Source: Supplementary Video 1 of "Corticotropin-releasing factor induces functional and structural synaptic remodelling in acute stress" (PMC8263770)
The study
The authors examine how short exposure to the stress neuropeptide corticotropin-releasing factor (CRF) relates to the structure and function of synapses on CA1 pyramidal cells in the mouse hippocampus, using stressed mice, CRF injections and acute brain slices.

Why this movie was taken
To follow calcium signals in the CA1 pyramidal cell layer with and without CRF. Acute 300 µm coronal slices from Thy1-GCaMP6 mice (P18-20) were imaged at room temperature by two-photon microscopy, 20x objective. GCaMP6 is a calcium indicator, brighter when calcium rises, shown here in grey. Two panels show the same field. Left: 300 images in artificial cerebrospinal fluid (label CTRL), then 300 with 100 nM CRF (label CRF). Right: 600 images after 15 min in CRF, same settings. Each image averages 15 frames at 30 ms intervals. Each panel has a printed clock running from 1 to 270 s; the right panel is a later recording. White, cyan and green arrowheads mark positions in both panels; their meaning is not explained. No scale bar is visible.

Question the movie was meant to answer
Does calcium signal in the CA1 pyramidal cell layer differ between control solution, CRF wash-in and after 15 min of CRF, and if so, in which cells and how?

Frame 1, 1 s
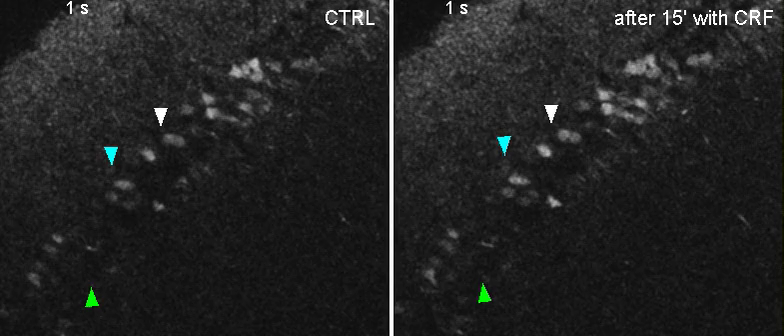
The CA1 pyramidal neurons sit in a curved band of cell bodies, and only some stand out because Thy1-driven GCaMP6 differs in level from cell to cell. A few thin processes leave the deeper side of the band, probably apical dendrites heading into stratum radiatum. The diffusely brighter tissue on the other side is then probably stratum oriens and alveus, where labelled basal dendrites and axons are too fine to resolve.

In these neurons, action potentials open voltage-gated calcium channels, and synaptic input can add calcium through NMDA receptors. GCaMP6 reports this as brightening that decays over about a second or more, so averaged images should catch bursts better than single spikes. In other hippocampal work, CRF acts on CRFR1 to raise excitability, through a smaller afterhyperpolarization or weaker A-type and delayed-rectifier potassium currents (PMC3715697). The experiment asks whether 100 nM CRF changes calcium here, early or after 15 minutes.

At the start, the same somata are visible in control and after CRF, so the population is largely preserved. Most differ little, but the small angular cell below the layer is about 1.6 times brighter after CRF, and a dim cell among the bright somata further along the band is nearly twice as bright. That could mean higher calcium, but a slight focus change could do the same. Steady brightness also reflects indicator level, so one frame cannot show who is firing.

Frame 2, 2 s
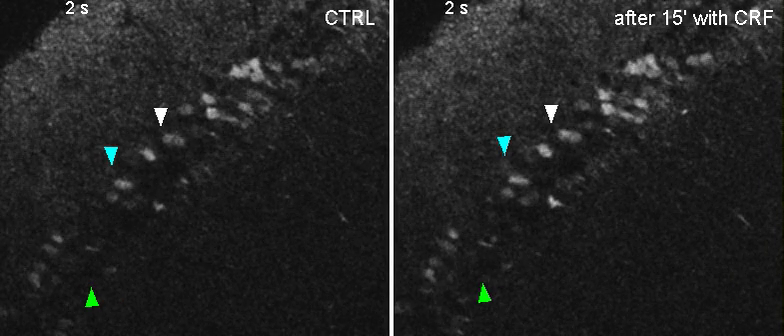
One dim CA1 neuron appears to start a calcium transient within this second in the recording made after 15 minutes of CRF. It lies on the radiatum side of the layer, about one cell diameter from the small angular cell, and brightens by roughly 40% between 1 and 2 s while its neighbours stay level. That is what a brief burst would do if it opened voltage-gated calcium channels in one cell. A single step is thin evidence, so the rise needs to persist and then decay. The dim cell among the bright somata further along the band also stays well above its control level.

The other labelled cells show no clear change, in control or after CRF. Small differences, such as the softer outline of the paired somata near the white arrowhead, are within flicker. Such quiet is unsurprising: in acute slices, CA1 pyramidal cells usually rest below spike threshold, with much of their long-range input cut. If CRF has made these cells more excitable, that need not show until input drives them to fire.

The small angular cell below the layer is still brighter in the CRF recording, so that difference is not single-frame noise, though resting calcium and focus remain unseparated.

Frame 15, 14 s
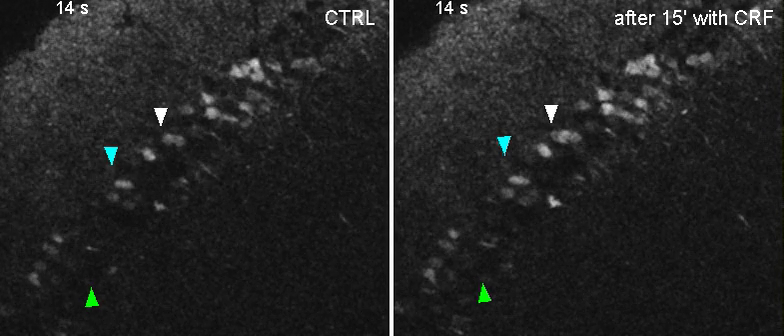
More CA1 neurons now produce calcium transients in the recording made after 15 minutes of CRF. The dim cell near the angular soma stays up for about three seconds, then falls back by about 7 s, so its early step was a real transient. Just below the cyan arrowhead, a cell barely visible at rest brightens beside the elongated soma at 6 s, is much dimmer by 9 s and has nearly gone by 10 s. At 14 s another dim cell lights up under the white arrowhead, widening the paired somata on one side. Neighbouring somata hold steady, which argues against a focus shift.

A short burst of action potentials probably let calcium in through voltage-gated channels; the fade over a few seconds fits calcium clearance plus slow unbinding from GCaMP6 at room temperature. These cells were dim beforehand, so the bright, steady somata are not necessarily the active ones.

Control shows no comparable event. Isolated firing, at different times, would fit CRF-raised excitability, but a few events cannot establish it. The white and cyan arrowheads probably mark responding cells.

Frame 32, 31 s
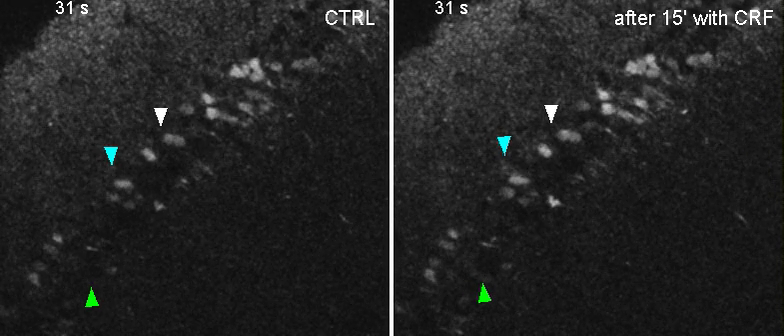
The cell under the white arrowhead has returned to rest after its calcium transient in the CRF recording. Its brightness falls by half in about 2 s and is back to baseline by about 20 s, leaving the paired somata as narrow as before, while the neighbouring cells hold steady. Such a decay probably reflects pumps and Na⁺/Ca²⁺ exchange removing calcium, stretched by GCaMP6 unbinding at room temperature. Full recovery argues against a damaged cell overloading with calcium.

The dim cell under the cyan arrowhead may be starting to respond again: a haze sits beside the elongated soma from about 25 s and strengthens by 31 s. The dim cell among the bright somata stays high after CRF, perhaps with sustained calcium.

In control solution, that last cell produces its own transient: at 26 to 28 s it brightens by about 40% for some three seconds while its bright neighbours stay level. Spontaneous bursting therefore occurs in this slice without CRF, so single events after CRF cannot be credited to the peptide. The comparison has to rest on how many cells fire and how often. Activity is sparse in both recordings, with no sign of synchronous discharge across the layer.

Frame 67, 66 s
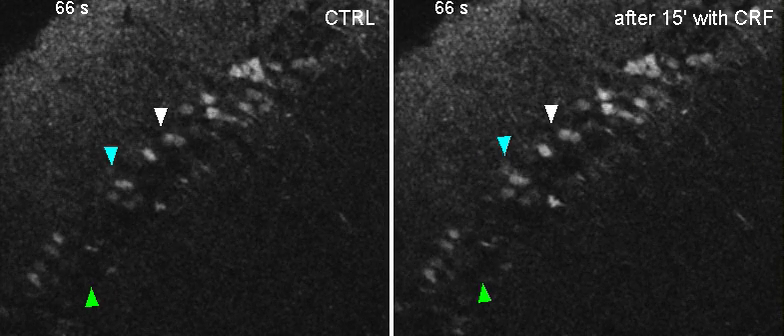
Two dim CA1 neurons now fire repeatedly after CRF. The cell under the cyan arrowhead builds up over about 33 to 35 s, peaks more strongly at 39 s, rests near background from 43 to 54 s, then responds again near 56 s and at 65 to 66 s. The cell under the white arrowhead fires at 39 s and again at 45 s, before its first rise has fully cleared. The cell near the angular soma also brightens several times between 35 and 65 s. Neighbouring bright somata stay nearly steady, so local calcium rises are more likely than a focus change.

Recovery between most events suggests that these cells reach threshold again and again, probably with brief bursts reopening voltage-gated calcium channels. Weaker potassium currents or stronger synaptic drive under CRF could cause this, and the movie cannot separate them. The white- and cyan-arrowhead cells coincide at 39 s but not at 45, 56 or 66 s, so a shared input is possible but not consistent.

Not every change is a burst. The dim cell among the bright somata falls at about 47 to 50 s from its high level to near its control brightness, as if sustained calcium were cleared. In control, that same cell fires once more at 63 s. Near the green arrowhead a slender process or small cell faintly brightens from 48 to 55 s after CRF, close to flicker.

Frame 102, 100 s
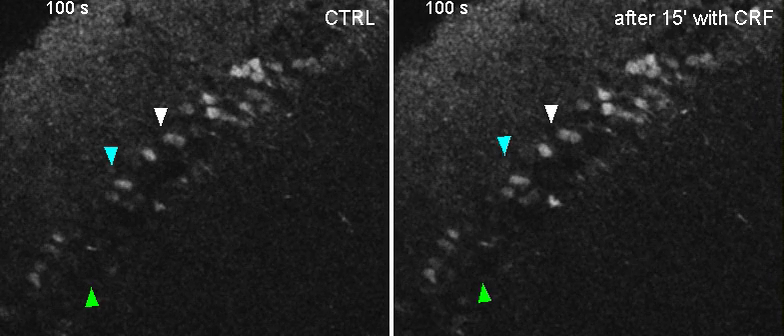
The CA1 neuron under the white arrowhead keeps firing in the CRF recording, with transients at 74 to 75 s and 83 to 84 s. Each time the paired somata widen on the side facing the arrowhead, then narrow within about 5 to 7 s. The cell beside the cyan arrowhead, back near background by 70 s, responds at 80 to 82 s and again at 90 to 91 s. Other bright somata hold steady.

Both dim cells therefore probably cross threshold every 6 to 30 s or so and recover in between. They come close together at 82 to 84 s, but the 75 s event belongs to one cell and the 91 s event to the other. Mostly separate timing favours drive within each cell, or separate synaptic input, over a common network burst.

Control is less active but not silent. The dim cell among the bright somata fires there a third time at 89 to 91 s, 27 to 36 s after each previous event. The white- and cyan-arrowhead cells have not fired in control up to 100 s, so for these two the contrast is clear. Near the green arrowhead a faint rise at 82 to 85 s after CRF is weak, and by 100 s the two arrowhead cells are at rest.

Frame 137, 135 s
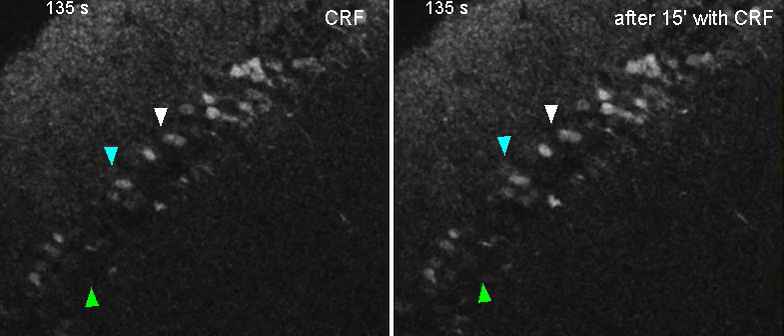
The CA1 neuron under the white arrowhead fires in control solution, before any CRF. At 109 s its rimmed soma appears beside the paired cells, almost doubling its brightness, and it fires again at 121 s; each rise falls by half in 3 to 4 s while neighbours hold steady. The rim fits GCaMP6 that is excluded from the nucleus (PMC4177405). This cell can therefore reach burst threshold on its own, and CRF is not needed to start it, although it was silent for the first 108 s.

After 15 minutes of CRF the same cell fires at 106 and 126 s, with similar size and decay. The cyan-arrowhead cell is in its busiest stretch so far, with overlapping rises at 102 s, 104 to 109 s, 113 to 118 s and 123 to 127 s, rest by 132 s and a slight haze at 135 s. Calcium probably summed because bursts came faster than pumps and exchange could clear it. The dim cell just beyond the paired somata also lights up for the first time, at 132 s.

The other panel passes from control into CRF at about 134 s. Its labelled cells look unchanged at the switch, apart from the dim cell among the bright somata, which begins to rise at 135 s. It had fired in control, and this is probably too early for peptide to have reached the tissue and acted.

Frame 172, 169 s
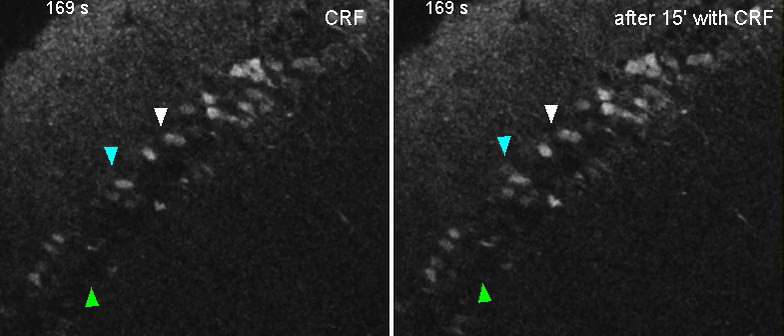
The CA1 neuron under the white arrowhead keeps up regular firing in the CRF recording, at 138 to 140, 148 to 149 and 162 to 163 s. The paired somata widen on its side each time and are narrow again within several seconds, while neighbouring bright somata hold their brightness. Intervals of about 10 to 14 s are within its earlier range, so it is sustaining its rate rather than speeding up.

The cell under the cyan arrowhead is at rest by 141 s, then fires at 144, 148, 163 and 168 to 169 s. It overlaps with the white-arrowhead cell near 149 and 163 s but not at 140 or 169 s, so any shared input is occasional. The dim cell beyond the paired somata fires again at 154 to 157 s. Beside the green arrowhead a slender process or small cell now brightens clearly, at 148 to 157 s, probably as calcium enters it during a burst.

During wash-in, the dim cell among the bright somata stays up from 135 to 139 s and then recovers. Since it was active in control, that is not evidence for CRF. The white- and cyan-arrowhead cells stay quiet for the 35 s after the switch. Slow peptide penetration or downstream signalling could explain this, but so could chance.

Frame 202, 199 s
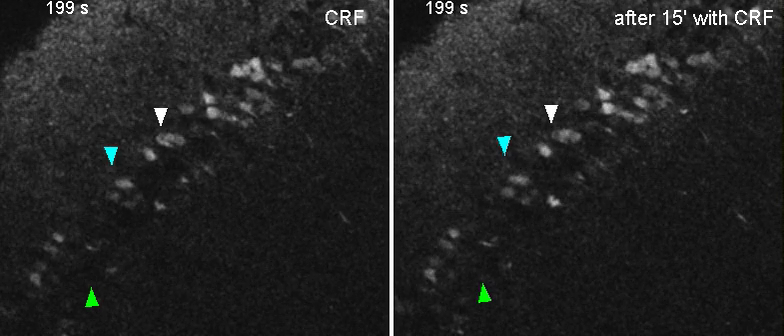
The CA1 neuron under the white arrowhead fires for the first time during CRF wash-in, about 40 s after the switch. At 172 to 174 s its rimmed soma appears beside the paired cells; it weakens by 179 s, is at rest by 184 s and lights up again at 198 to 199 s, while its neighbours hold steady. This cell already fired twice in control, and its first wash-in event comes about 50 s after the last of those. The delay would allow peptide entry and CRFR1 signalling, but the events could equally continue its spontaneous firing. The second is its largest so far.

A new cell joins in: the dim neuron near the angular soma, silent in control, produces one transient at 187 s. That would fit early recruitment by CRF, though one event could be chance. The cell among the bright somata fires again at 198 s, as it did in control, and the cyan-arrowhead cell stays dim.

In the later recording the cyan-arrowhead cell peaks at 173 to 174 s and rises more weakly from 183 to 190 s. The white-arrowhead cell fires at 181 and 198 to 199 s, and the cell beyond the paired somata at 171 to 172 s. The structure beside the green arrowhead brightens again at 174 to 176 s and 193 to 194 s, so it responds repeatedly after prolonged CRF.

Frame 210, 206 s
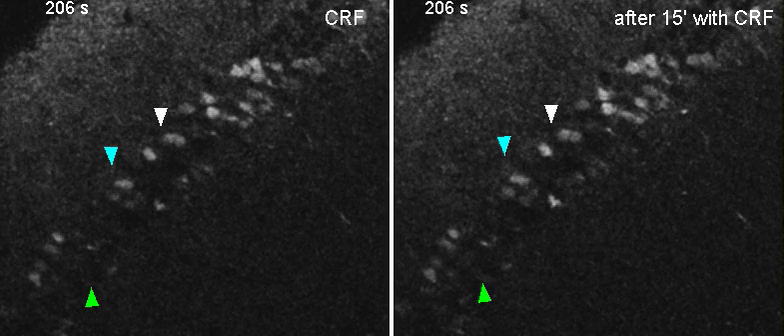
The CA1 neuron under the white arrowhead recovers from its second wash-in transient. Its rim still stands out beside the paired cells about half a second after 199 s, dims by 201 s, is only a trace at 203 s and is back to rest by 205 to 206 s, while neighbouring somata hold steady. This smooth decline over several seconds is what calcium extrusion and GCaMP6 unbinding would give after a brief burst. Return to baseline argues against a sustained calcium load.

In the later recording, the same cell fades over a similar few seconds. Half-decay is about 3 s there, during wash-in and in control, so clearance shows no obvious difference with CRF. If CRF acts on this cell, it more likely changes how often the cell fires than how it removes calcium. The matching clock times are coincidental, because the recordings were made separately.

The cyan-arrowhead cell stays quiet during wash-in, but in the later recording it makes a small rise at 204 to 206 s. The cell near the angular soma and the structure beside the green arrowhead also brighten weakly there at about 206 s. In the wash-in recording the green-arrowhead region stays quiet.

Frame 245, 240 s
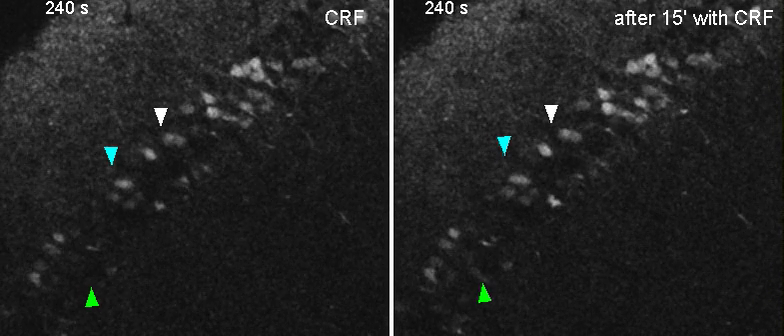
The CA1 neuron under the white arrowhead fires a third clear calcium transient during CRF wash-in. It stays at rest from 212 to 229 s, then its rimmed soma reappears beside the paired cells at 233 to 235 s and has mostly faded by 240 s, while neighbouring somata hold steady. Events near 173, 198 and 234 s follow two in control, so a modest rise in rate is possible but not secure with so few events. The cell among the bright somata fires again at 235 s, as it did in control, and the cyan-arrowhead cell still shows no response.

The later CRF recording is busier and involves more cells. The white-arrowhead cell fires at 214 to 215 s and begins another rise at 240 s. The cyan-arrowhead cell rises weakly at 218 s and strongly at 230 to 231 s, and the cell beyond the paired somata at 213 and 234 to 235 s.

Beside the green arrowhead, the slender structure gives its strongest response so far: it nearly doubles in brightness at 237 to 238 s and is still fading as a streak at 240 s. Its narrow, tapering outline suggests a proximal dendrite or a small soma. Calcium entry during a burst, or local synaptic input through NMDA receptors, would look alike here.

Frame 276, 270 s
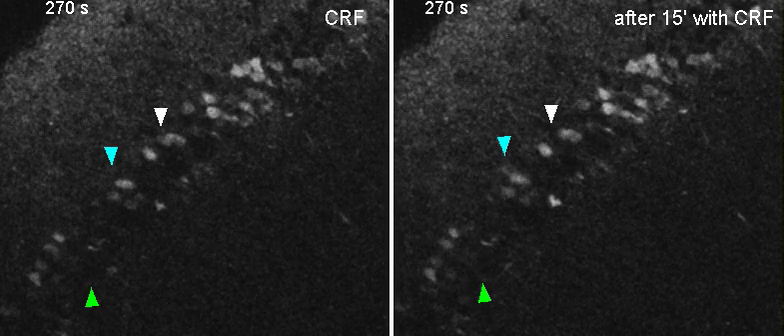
The CA1 neuron under the cyan arrowhead ends the later CRF recording firing at short intervals. Its dim soma brightens beside the elongated cell from 241 to 245 s, is back near background by 250 s, rises again at 253 to 256 s, is down by 261 s and is bright once more at 268 to 270 s, while neighbouring somata hold steady. Intervals of about 12 to 14 s, with clearance between them, suggest repeated brief bursts, through intrinsic excitability or synaptic drive. The white-arrowhead cell fires there at 241 and 257 to 258 s. The structure beside the green arrowhead brightens again at 256 to 259 s, so its response recurs.

During wash-in the cyan-arrowhead cell remains quiet, whereas the white-arrowhead cell fires a clear fourth time at 267 s and is still fading at 270 s.

Overall, two of the cells followed fire in control, three during wash-in and six after 15 minutes of CRF. The white-arrowhead cell goes from two transients in about 134 s of control to four in a similar wash-in period and about 15 in 270 s afterwards, with similar decay. That fits more frequent firing and more recruited cells with prolonged CRF, but one field without a vehicle or washout cannot exclude spontaneous drift.

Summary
CA1 pyramidal neurons fire when synaptic input and intrinsic currents bring them to threshold. Calcium then enters, probably through voltage-gated channels during brief bursts, and GCaMP6 reports it until pumps and exchangers clear it. In control solution (1 to about 134 s) the layer was mostly quiet but not silent: a dim cell among the bright somata fired at 27, 63 and 90 s, and the neuron under the white arrowhead at 109 and 121 s. During CRF wash-in the white-arrowhead cell fired at 173, 198, 234 and 267 s, the cell among the bright somata went on much as before, and a cell near the angular soma fired once, at 187 s. After 15 minutes of CRF the white-arrowhead cell produced about 15 transients in 270 s, and the cyan-arrowhead cell, silent before, about 20. The structure beside the green arrowhead responded repeatedly, most strongly at 238 s, and the cells beyond the paired somata and near the angular soma were also active. Bright neighbours showed no comparable transients, and the white- and cyan-arrowhead cells were not consistently synchronized. In other work CRF raises CA1 firing through CRFR1 and weaker potassium currents (PMC3715697), but the movie does not show the mechanism.

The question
The movie answers this partly. Calcium signals differ between conditions in how many cells fire and how often, with no layer-wide rise. Two of the cells followed were active in control, three during wash-in and six after 15 minutes. The white-arrowhead cell fired about 0.9 times per minute in control, 1.8 during wash-in and 3.3 after 15 minutes, with half-decay near 3 s in all three, so CRF more likely changes firing frequency than calcium clearance. The cyan- and green-arrowhead sites were quiet in control and wash-in and clearly active only later. Wash-in itself differs little from control. Causation remains unproven: this is one field, without vehicle switch, washout or CRFR1 blocker, and spontaneous drift could contribute. The later recording may also sit at a slightly different depth, since the angular cell is about 1.6 times brighter, which could bring some cells into view. Depth does not easily explain the white-arrowhead cell, whose baseline and transient size are similar throughout.

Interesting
1. The responding cells were dim at rest, while bright somata showed no clear transients. Low resting calcium, or modest indicator expression that buffers calcium less, could make transients easier to see; bright cells may be overfilled or unhealthy. The pattern is fairly clear, its cause uncertain. Patch recording with imaging of dim and bright cells would test it.

2. CRF may act in two ways: raising the rate of cells that already fire (white arrowhead) and recruiting silent ones (cyan, green). Cells might differ in CRFR1 level, depth or synaptic drive. Confidence is moderate for the contrast after 15 minutes, low for any effect of wash-in. Repeated wash-ins with a vehicle switch and CRFR1 antagonist, followed by receptor labelling, would help.

3. Active cells fired repeatedly after prolonged CRF, often 6 to 20 s apart. The white- and cyan-arrowhead cells sometimes coincided (39, 163 s), but over the whole recording no more than chance would give. This suggests separate bursting cells more than a shared rhythm. Confidence is moderate for independence, low for mechanism. Blocking glutamate and GABA receptors, then measuring afterhyperpolarization and potassium currents, would separate synaptic from intrinsic causes.

